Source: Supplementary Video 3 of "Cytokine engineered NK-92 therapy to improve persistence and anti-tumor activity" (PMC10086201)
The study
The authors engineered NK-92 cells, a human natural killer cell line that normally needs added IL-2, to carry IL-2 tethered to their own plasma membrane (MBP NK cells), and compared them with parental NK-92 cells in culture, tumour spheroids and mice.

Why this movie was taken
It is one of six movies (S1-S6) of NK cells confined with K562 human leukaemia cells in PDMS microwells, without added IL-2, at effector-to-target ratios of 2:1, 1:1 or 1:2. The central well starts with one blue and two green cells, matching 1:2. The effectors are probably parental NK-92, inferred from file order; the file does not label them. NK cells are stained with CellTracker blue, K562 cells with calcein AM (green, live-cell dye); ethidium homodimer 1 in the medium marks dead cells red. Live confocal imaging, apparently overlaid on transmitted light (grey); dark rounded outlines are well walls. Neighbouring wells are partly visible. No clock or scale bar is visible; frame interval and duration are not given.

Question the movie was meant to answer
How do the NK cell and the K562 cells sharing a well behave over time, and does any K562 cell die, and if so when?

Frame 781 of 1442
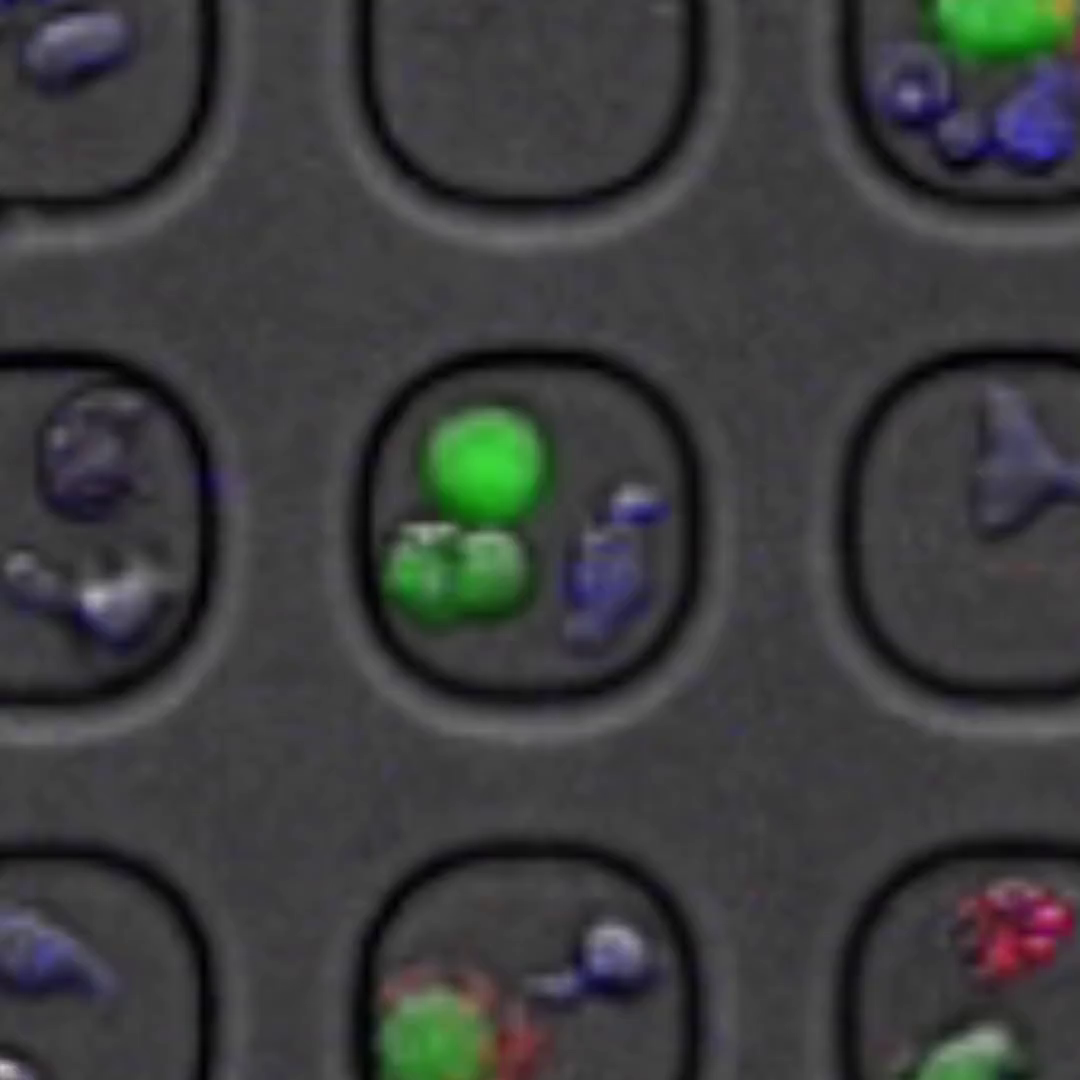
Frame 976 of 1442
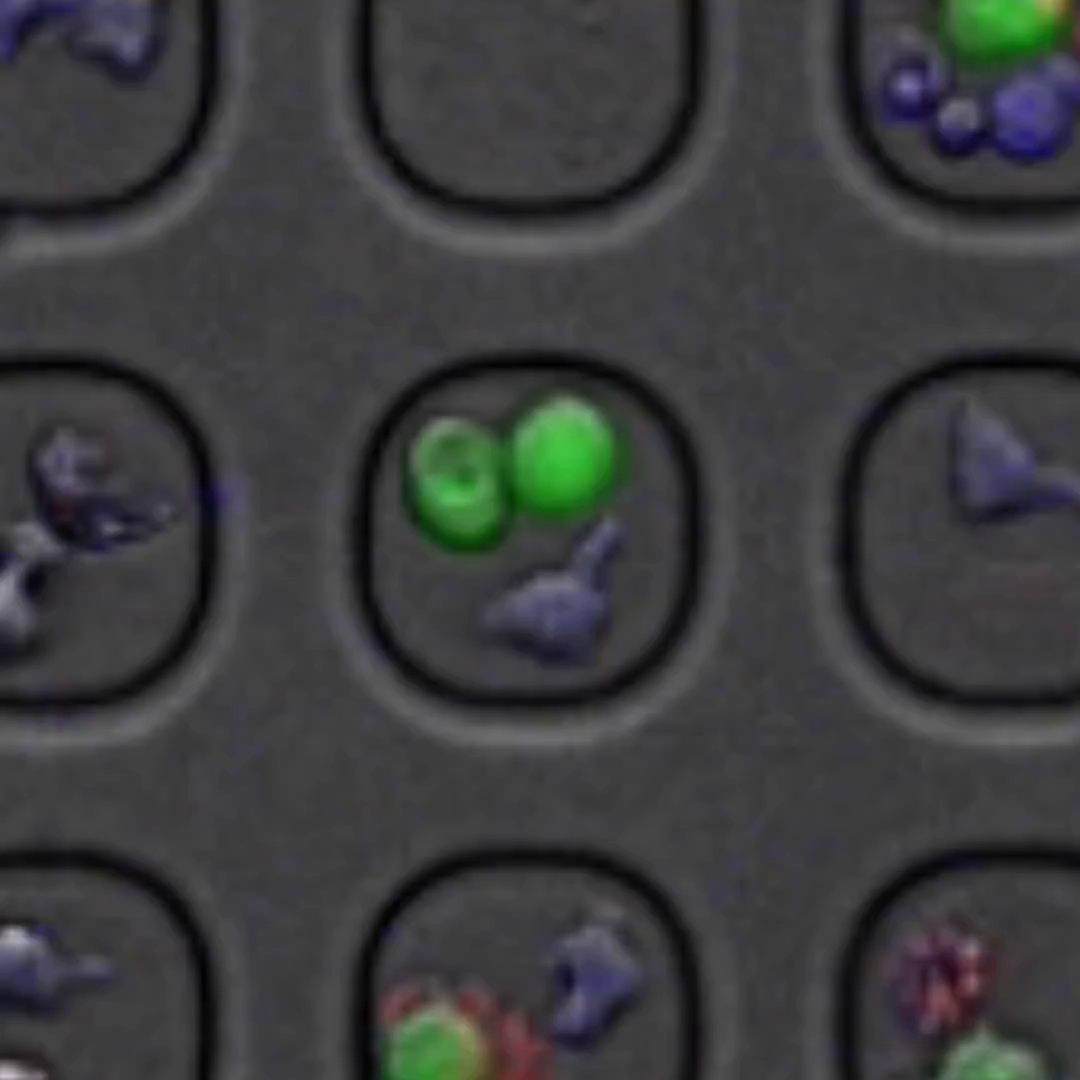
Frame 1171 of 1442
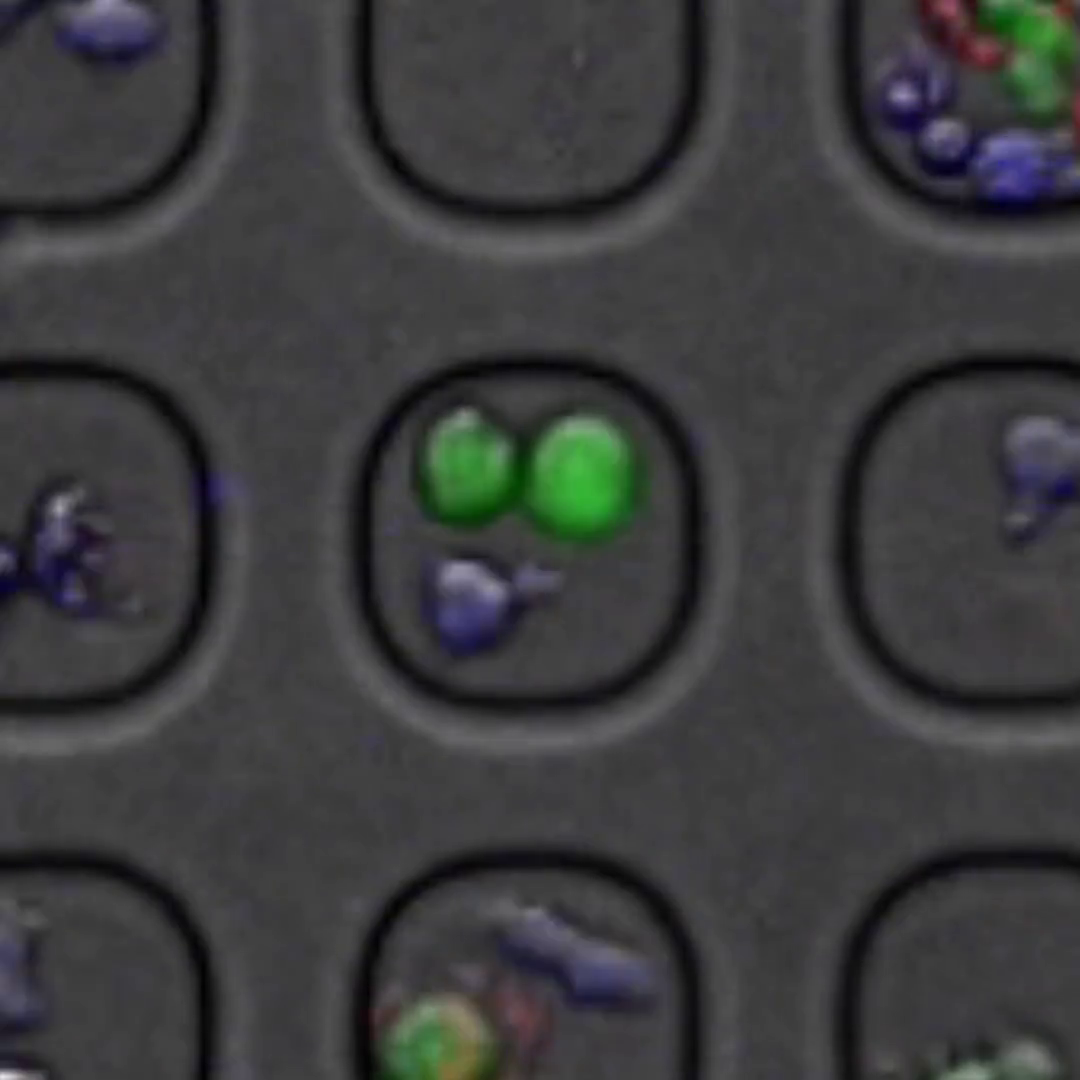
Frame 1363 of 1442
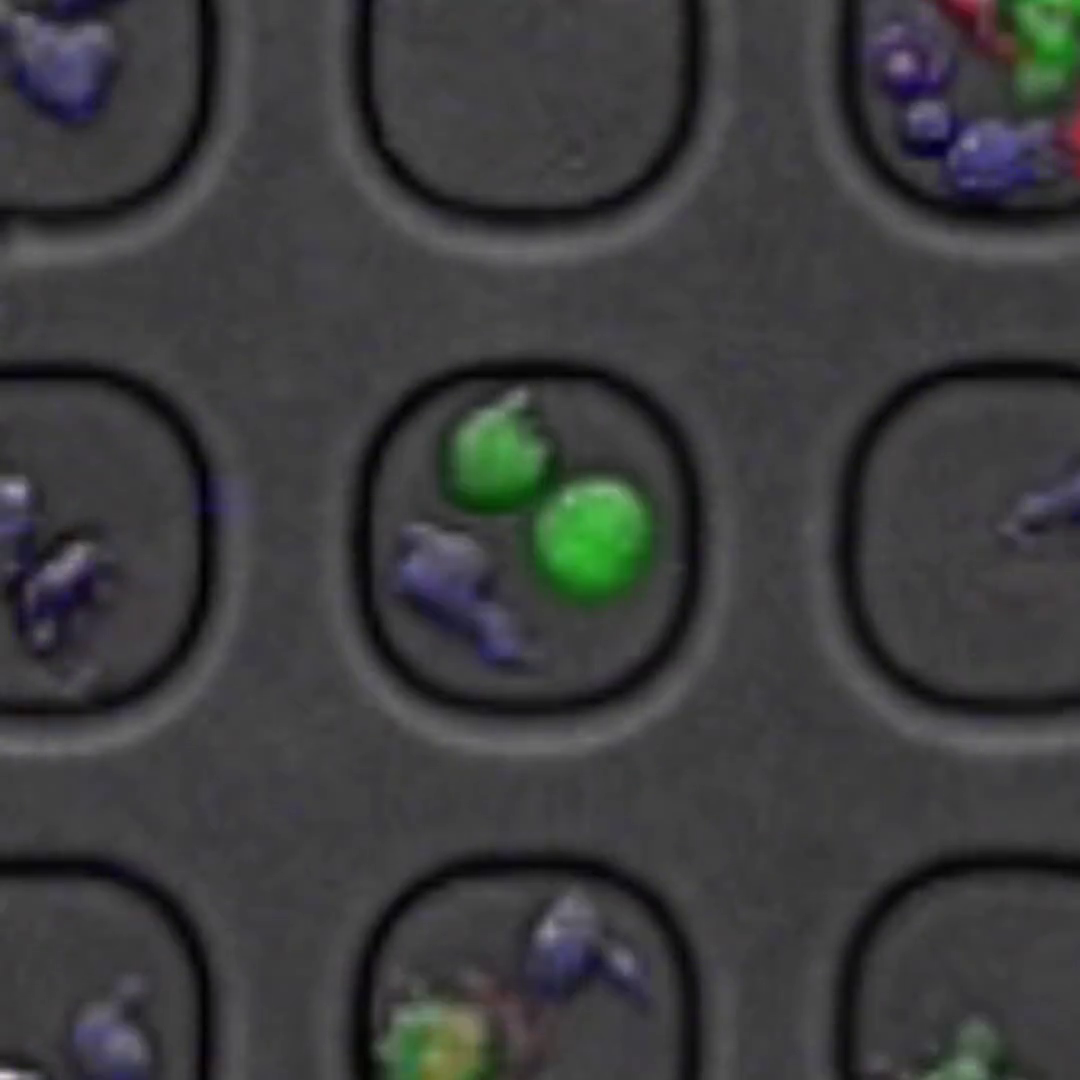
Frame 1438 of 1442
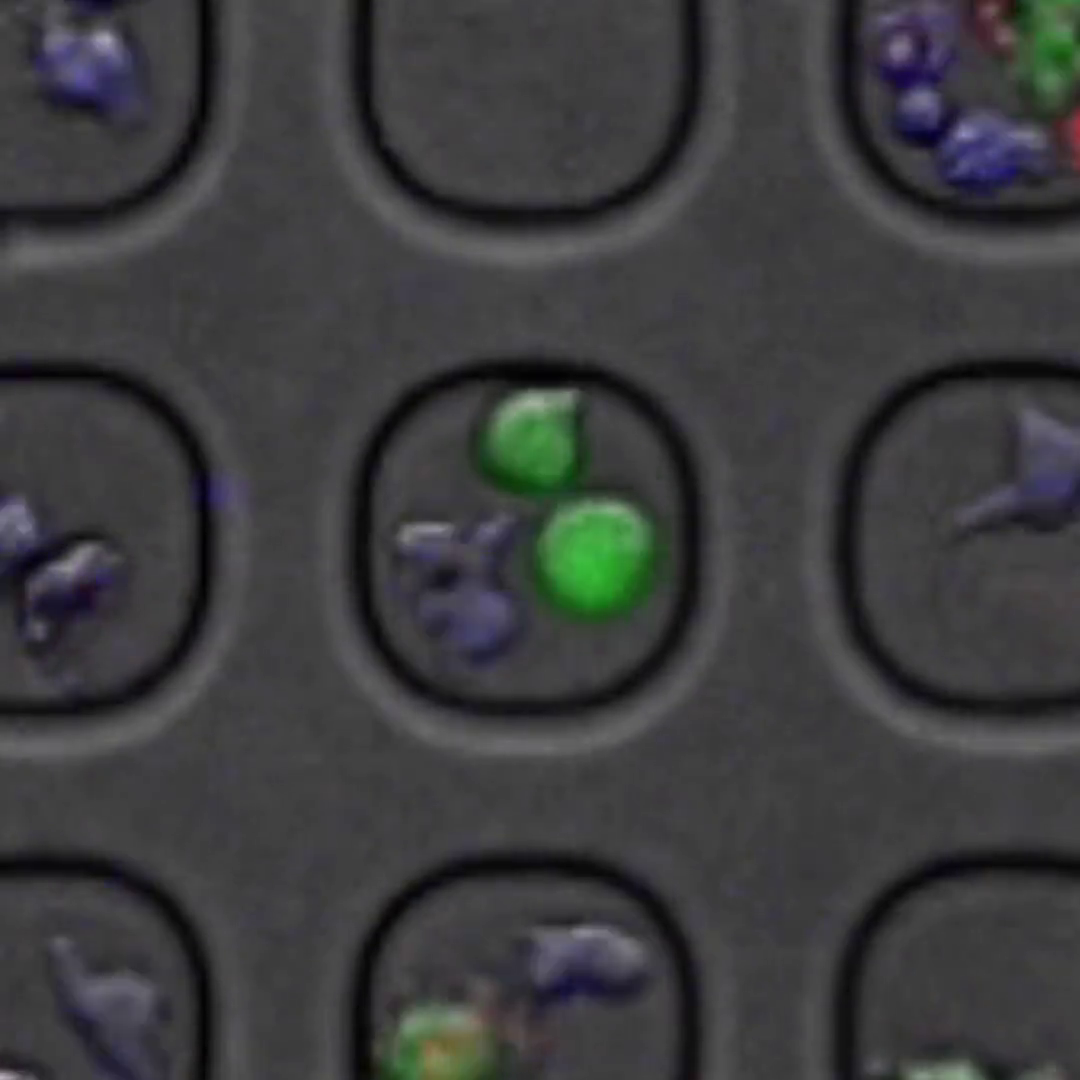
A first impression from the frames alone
Blebbing, inclusion, cap and late projections may all occupy one persistent pole of the dim K562 cell. Seen: at about 657 blebs cover much of the cell. By 740-822 they are confined to one lobe, the one away from the NK cell, while the NK-facing lobe is smooth. At 863-904 the bleb lobe breaks into a few spheres. At 945-1068 a vacuole-like inclusion sits at that end. At 1109-1191 a cap-like bump sits there, and at 1232-1438 pointed projections. Allowing for the slow turning of the cell, these positions match one pole carried round with the cell. The notes treat them as separate episodes. Calcein is kept and ethidium excluded throughout. Inference: one half of a two-lobed cell was damaged or contractile and was resorbed, leaving a scar, while the other half kept a normal cortex. An asymmetric failed cytokinesis, or apoptosis confined to one side, could do this. Established: blebs form where cortical tension detaches membrane and can be retracted when the cortex reassembles.

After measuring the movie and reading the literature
A leukaemia cell's damaged side stays one-sided
One leukaemia cell beside a natural killer cell bubbled violently, mostly on one side, then drew the bubbles in, and a hollow, a bump and two spikes followed on what looks like that same side, while the dyes showed no leak; whether it was dying or surviving cannot be told.

What could not be tested comes first. No mark on the cell lets a patch of membrane be followed; no chromatin or caspase label tells division from death; only one cell shows the full sequence, and it appears in none of the five other movies opened.

What is seen: a dim leukaemia cell in a well with a brighter one and a parental NK-92 cell is a smooth sphere for 27 of 60 distinct images. At f658 it blebs over its whole outline; from f733 blebs occupy one lobe, the other being smooth; by f853-901 a few large blebs remain at that end; at f925 they are gone and a round hollow sits there; then a bump, then two horns.

Is it one pole? In 25 of 33 images with a usable angle, the end turned about 135 degrees while staying 97 +/- 11 degrees from the bearing to the bright cell; the lab-frame angle varied by 44. Fixed lighting is thus unlikely, though it did mislead one metric. Against it: image-to-image agreement is weak (p = 0.06), a texture metric drifts, and I joined two metrics unblinded. The neighbours bound the same sides throughout, so a pole renewed on the free side would look alike.

What is it? Ethidium never enters while dead cells in the same frames are strongly red. The cell ends irregular and 23% smaller than just before blebbing, but only 12% smaller than earlier, and its relative calcein began to rise before blebbing, so shrinkage is suggestive. Blebbing that ceases in a shrunken cell is a described course of apoptosis. An S2 neighbour forms the same two-lobed shape, yet sheds bodies rather than resorbing its blebs, which supports apoptosis for the lobe and not for the resorption. Repair after a sublethal hit is a serious rival. Failed division is less likely: all-round blebbing preceded any furrow, though the cleft at f781 is symmetric.

The paper displays this cell: Figure 5A arrows mark it at 1:30, 2:00 and 2:30, called alive with membrane seemingly destroyed. Its lysis score rests on a dead signal, so a sealed dying cell would count as alive; that is a caution, not shown here. NK-target blebbing in microwells is known. What remains new is one cell's order of events at one apparent pole. The first reader's observation partly holds; cause, including death confined to one side, stays open.

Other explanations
1. Sublethal NK damage with repair and recovery, about 27% (close to the authors' 'still alive'). For: NK processes approach just before t28, blebs are drawn in, no dye entry. Against: the smooth outline does not return by the end; the bleb lobe faces away from the NK cell; no pore or calcium reporter.
2. Failed asymmetric cytokinesis, about 15%. For: smooth sphere beforehand, two similar lobes with a cleft at t33 (elongation 1.43), one outline afterwards; area and calcein rose before the event. Against: blebs cover the whole outline before any furrow; final cell is not larger; the two-lobed form also occurs in a disintegrating S2 cell; no plate or second nucleus visible, though without a nuclear label their absence says little.
3. Other or mixed cause, about 8%.
Separately, for the pole: (a) one carried surface patch, about 55%; (b) a pole renewed on the unobstructed side, about 30%; (c) unrelated features brought together by chance and metric choice, about 15% (weak step correlation and drifting texture metric are for it; 72-114 deg range over about 135 deg of turning is against).
Two separate cells: under 3%, one outline before t27 and after t39 and no entering cell. Lighting alone: rejected for the bump and horns, which break the outline and move, though it does bias brightness metrics.

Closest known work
Nearest opened: PMC2980494 (passages read), NK killing in microwells: half of the analysed slow target deaths (16 of 32) showed blebbing with slow calcein leakage. Same: NK, target, microwell, blebbing. Differs: calcein leaked; no persistent pole, resorption or hollow in the passages read.
PMC2363987 (passages read): medulloblastoma apoptosis in stages, extensive blebbing then blebbing ceases in shrunken or fragmented cells. Same order; different cell and trigger, no pole.
PMC8410835 (passages read): reversible sublethal perforin damage by CTL, half-life about 57 min; different cells and readouts.
PMC4820656 (opened): microwell NK screen, no bleb passage returned.
Abstracts only: PMC10329692 (recovery from profound blebbing), PMC6170572 and PMC5655817 (anastasis), PMC4328143 (stable polarised blebs).
Left as new: one cell's order of bleb lobe, resorption, hollow, bump and horns at one apparent pole.

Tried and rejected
Green-minimum hollow detector locked on edges; black-top-hat version gave a plausible hollow only at about t40-42. Relief outline failed after t38. Bright-relief horn metric gives a false top pole in the smooth cell. Texture dipole drifted and speaks against a constant angle; reported, not used. NK contact distance not used: blue halos touch both cells and blue fades. Direct patch tracking impossible for lack of marks. S2 comparison cell is cropped by the frame, so only roughness in a fixed window was measured, which includes part of a second K562 cell.

